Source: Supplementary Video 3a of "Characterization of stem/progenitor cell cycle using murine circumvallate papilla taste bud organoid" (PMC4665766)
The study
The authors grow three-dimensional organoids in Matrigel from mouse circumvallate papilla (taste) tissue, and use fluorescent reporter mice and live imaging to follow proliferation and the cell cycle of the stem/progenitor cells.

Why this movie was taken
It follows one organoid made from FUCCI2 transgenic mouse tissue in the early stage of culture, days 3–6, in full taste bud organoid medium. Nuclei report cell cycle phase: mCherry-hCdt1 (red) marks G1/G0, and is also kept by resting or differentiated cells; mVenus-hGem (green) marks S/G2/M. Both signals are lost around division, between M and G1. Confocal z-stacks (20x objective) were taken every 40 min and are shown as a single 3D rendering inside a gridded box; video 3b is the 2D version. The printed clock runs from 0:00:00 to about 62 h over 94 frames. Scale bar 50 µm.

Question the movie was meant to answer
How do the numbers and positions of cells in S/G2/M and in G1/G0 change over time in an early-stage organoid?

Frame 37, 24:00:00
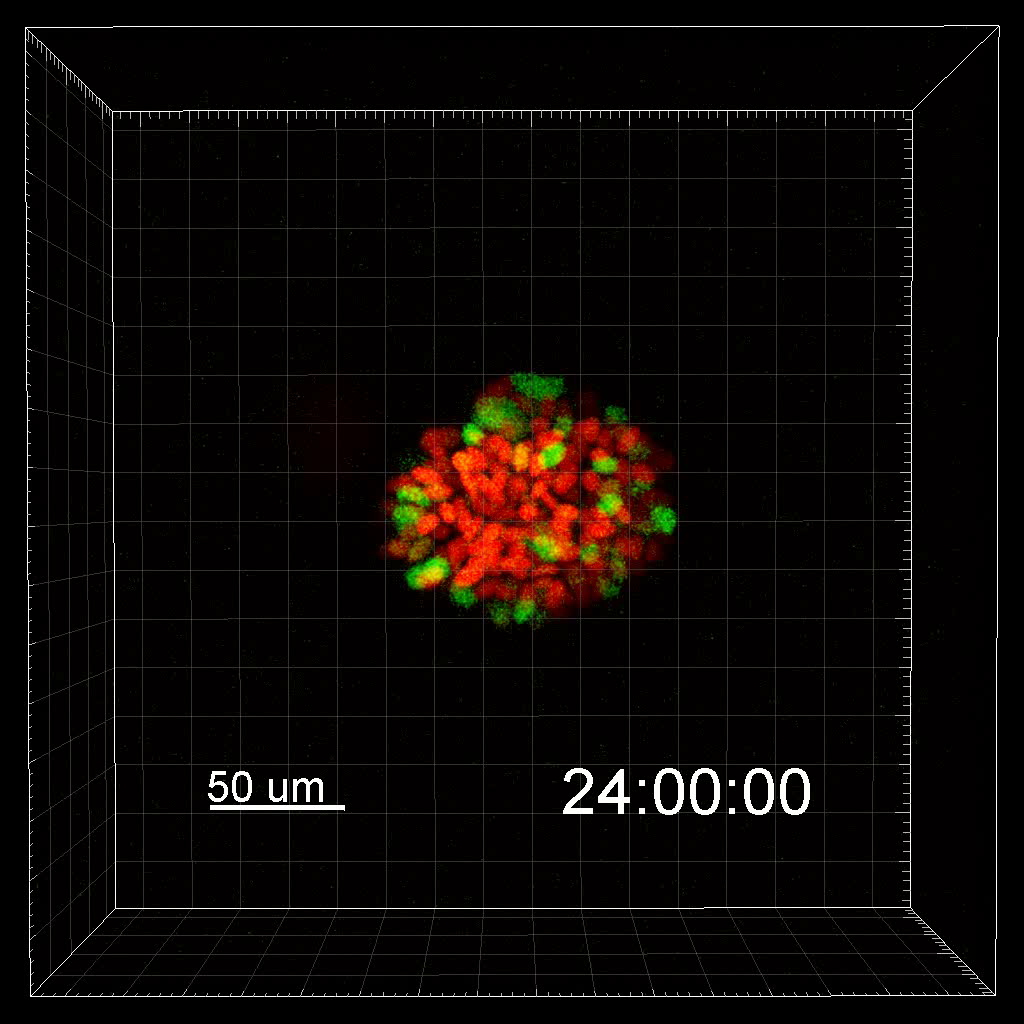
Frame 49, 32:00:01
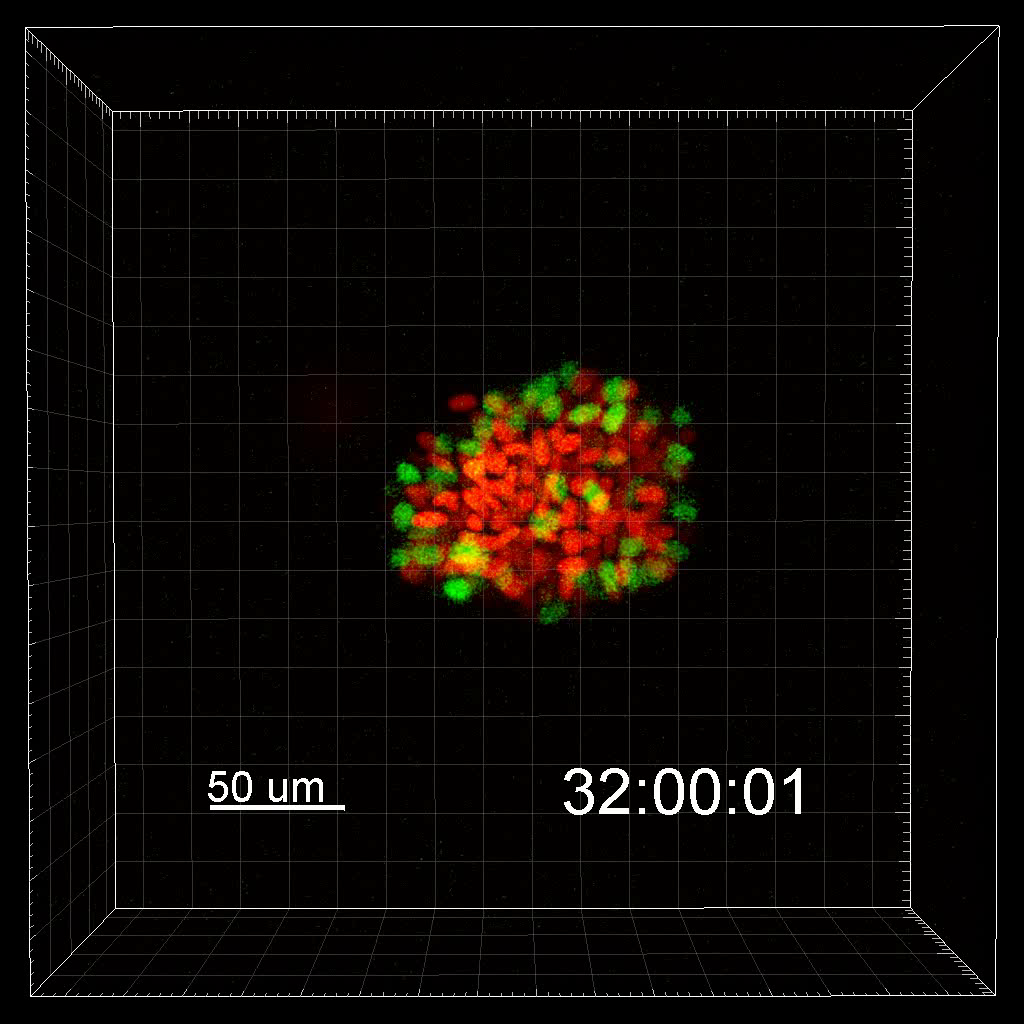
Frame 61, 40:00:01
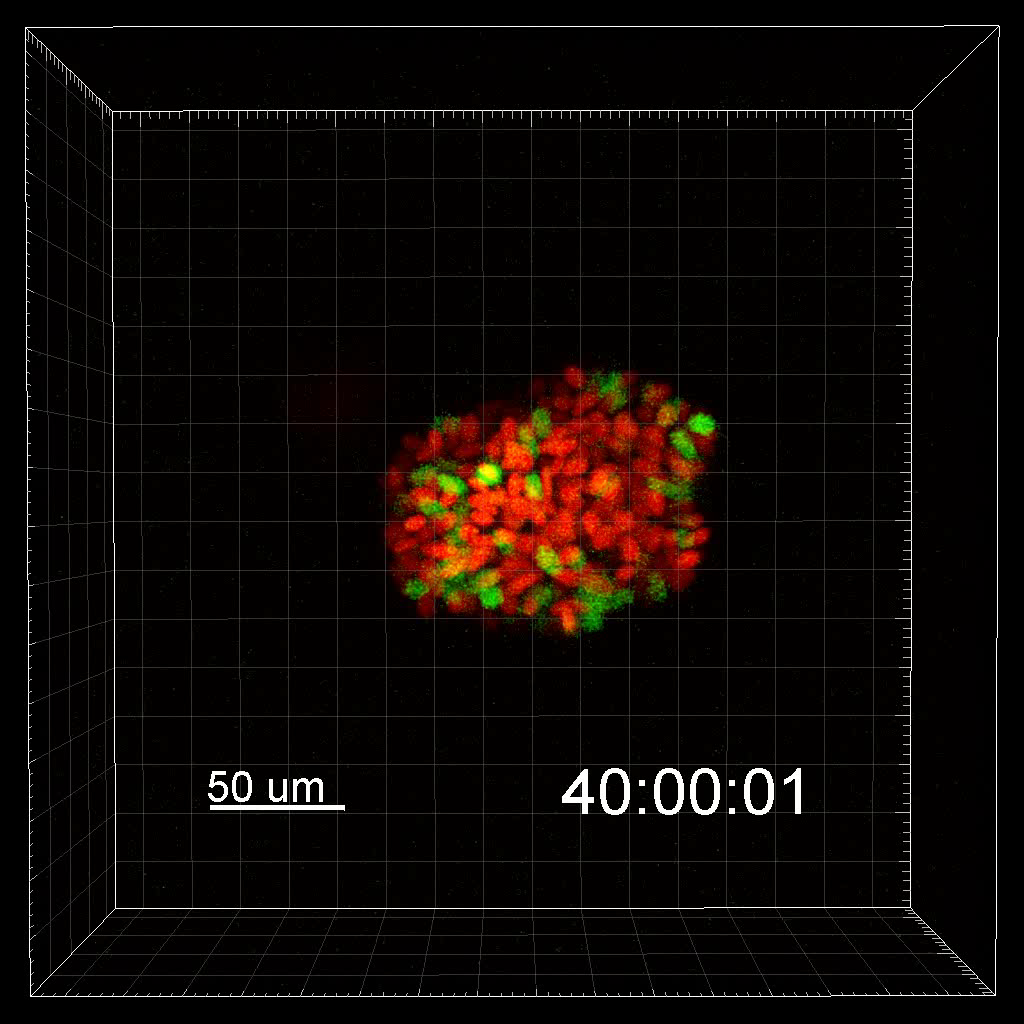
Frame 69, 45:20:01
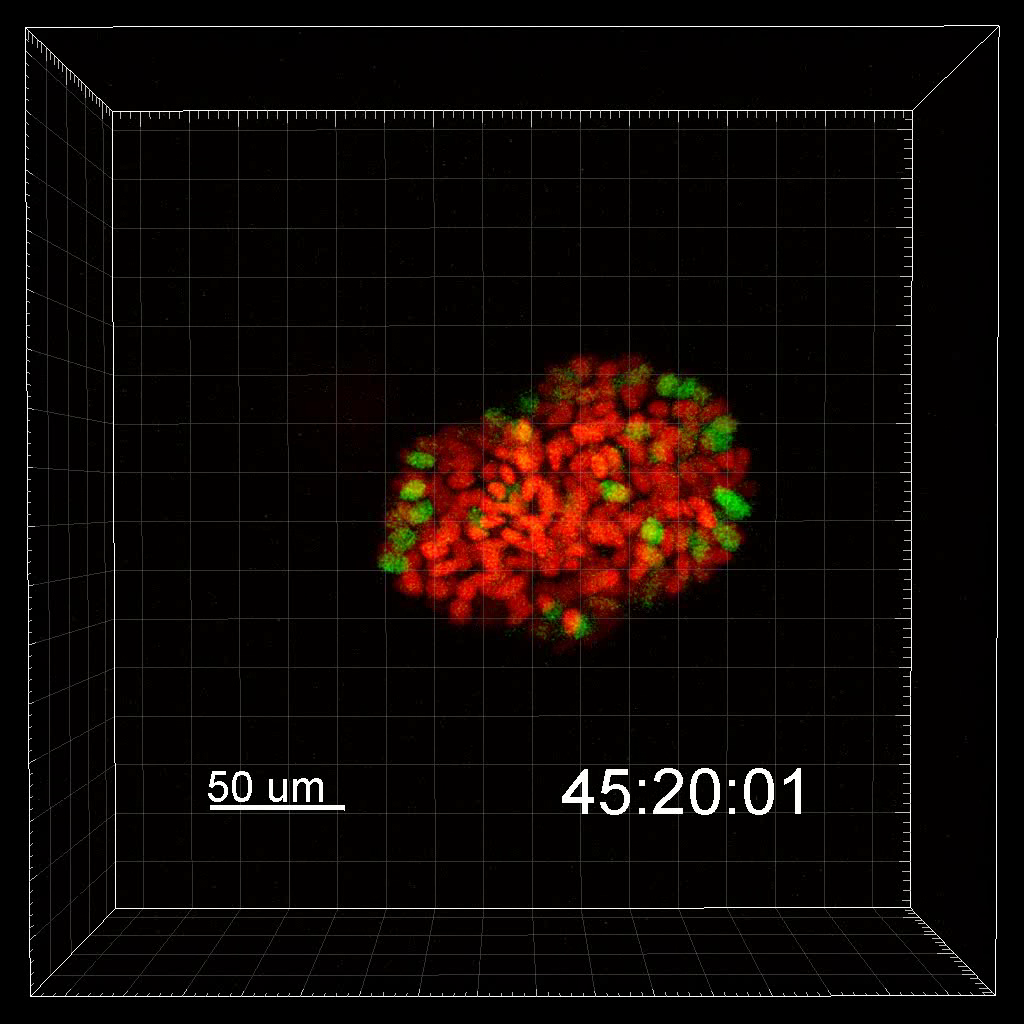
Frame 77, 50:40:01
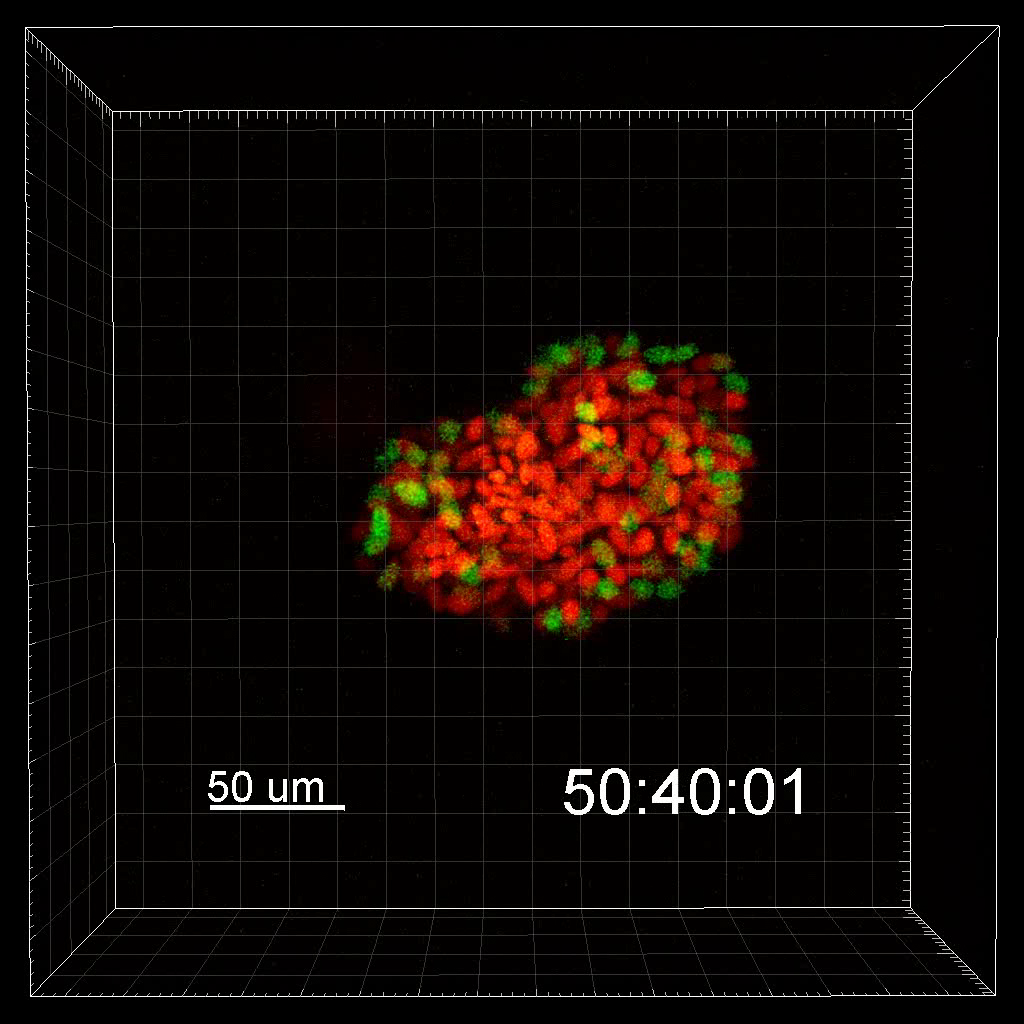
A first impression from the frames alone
A patch of cells away from the rim enters S/G2/M together and leaves almost together. Between 35:20 and 42:00 a cluster of neighbouring nuclei inside the left half turns mixed and then hGem-positive, while the interior on the right stays hCdt1-positive. By 44:00 nearly all of this cluster has lost hGem. The right rim keeps bright hGem over the same frames, so bleaching, a focus change or a rendering change is unlikely to explain the loss. This is the clearest exception to the rim rule, and it is locally synchronous, as a clone of recently divided relatives or a shared local signal would be. The left lobe and its notch become distinct at about this time, so the burst may have helped build that lobe; this link is a guess. The patch may lie on the near surface and so still be an outer-layer event.

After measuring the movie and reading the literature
Green patch is likely surface cells seen face-on
A group of dividing cells that seems to sit inside a young taste organoid is missing from the companion single-slice movie, so it is probably part of the outer layer seen face-on; eight of its cells finish dividing over about four hours, four of them within one 40-minute step, which is not shown to be more than chance.

Two tests that would settle this could not be run: the depth of each nucleus, because only one optical section is available, and lineage, because the cells carry no clonal label. What follows is limited by that.

What is seen. The left middle of the projected organoid gains and loses hGem. Its green fraction climbs from 0.06 at frame 53 to 0.24 at frame 61 and falls from 0.20 to 0.04 between frames 65 and 66, while the right interior stays at or below 0.07 and the right rim stays bright with a mild decline. Red nuclei keep normal continuity across that step, so a focus or view jump is unlikely.

Of eight nuclei followed one by one, four lose hGem at frame 66 and the others at 60, 61, 64 and 65, a spread of about 4 h. Entry is spread in the five that can be read. Losses are abrupt, some with a diffuse haze first, as the paper shows at division.

Are they unusually coordinated? Across 172 tracked exits, neighbours are no more synchronous than the null (0.194 against 0.199, p=0.62), but this test would miss one small clone. Four of eight in one frame gives p from 0.04 to 0.39 depending on the null, for a patch picked afterwards. Coordination is neither shown nor excluded.

The interior location is where the first reading fails. In Video 3b, one section of the same organoid, the core is free of hGem in 12 of 13 frames from 54 to 66 while the rim is positive in all 13. Only 1 of 72 left-inner detections has matching green in that section, against 39 of 135 at the rim. The section can show core hGem: it does at frames 11-13 (0.05-0.06), which also means the outer-only rule is not strict by this measure. The most likely reading, inferred, is that the patch lies on a face of the organoid. Colour overlay fits the mixed nuclei (r=0.74), though real double-positive nuclei also exist at S entry. The late organoid shows the same contrast between 3D and 2D views.

The paper already reports outer-layer hGem and a whole-organoid rhythm, but no regional or clonal timing in Figs 4-8 or the supplement. Correlated sister cycles are known in intestinal organoids, so a clonal cohort would be unsurprising.

The lobe link is untested; the notch is visible by frames 53-57, before these losses.

Conclusion: a real local group of divisions in one organoid, probably on its surface. The apparent interior position is most likely a projection effect. Original z-stacks with lineage tracking would settle it.

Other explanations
1. Small clone of sisters and cousins on the surface dividing near-synchronously (0.25). For: 4 of 8 lose hGem at frame 66, a fifth at 65; sister cycle times correlate (R=0.80) in gut organoids. Against: 3 of 8 left 1-4 h earlier; entry is spread in the 5 readable nuclei; no neighbour excess overall, with weak power. Untested: lineage.
2. Shared local signal (0.1). For: regional traces are partly out of phase. Against: no neighbour excess. Mechanism untested.
3. Genuine interior cycling (0.12). Against: 2D core empty in 12 of 13 frames. For: one depth only; 2D core hGem at frames 9-16.
4. Focus, rendering or bleaching step at 65->66 (0.03). Against: red continuity and retained right rim.
5. The burst built the left lobe: cause untested. The notch is already visible in 3b by frames 53-57, before these losses.
Note: S/G2/M lasts about 8 h in every cycle class (Fig. 6d), so shared entry and shared exit are not two independent signs of coordination. (Rivals 1 and 2 may hold together with a surface location.)

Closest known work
PMC4665766 (source; opened, passages and figures): same outer-layer hGem and whole-organoid rhythm; no local cohort described. Nearest outside paper: PMC9708068 (opened at passages): sister cells in intestinal crypt organoids share division fate and cycle duration (R=0.80); different tissue, with true lineages. Left as new here: only an unproven local cohort of 8 nuclei in 1 organoid. PMC4299496 (not opened, abstract only): clock and cell cycle locked in fibroblasts; bears on the global rhythm only. PMC10438469 (not opened, abstract only): fate lineages in organoids, not local timing.

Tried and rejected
Focus or view jump at 65->66: rejected by red continuity. Neighbour synchrony over all exits: no excess, limited power. Patch-specific timing test: p 0.039, 0.13 or 0.39 depending on the null, chosen after the fact, inconclusive. Scan for local drops: second-ranked peak at 65->67 (2104 px; first 2178 px at 4->6) lies at the lower-left edge; other times and places reach 1400-1755 px. Automatic tracks inside the patch were not relied on because of identity swaps. Literature search for local S-phase patches returned nothing relevant.

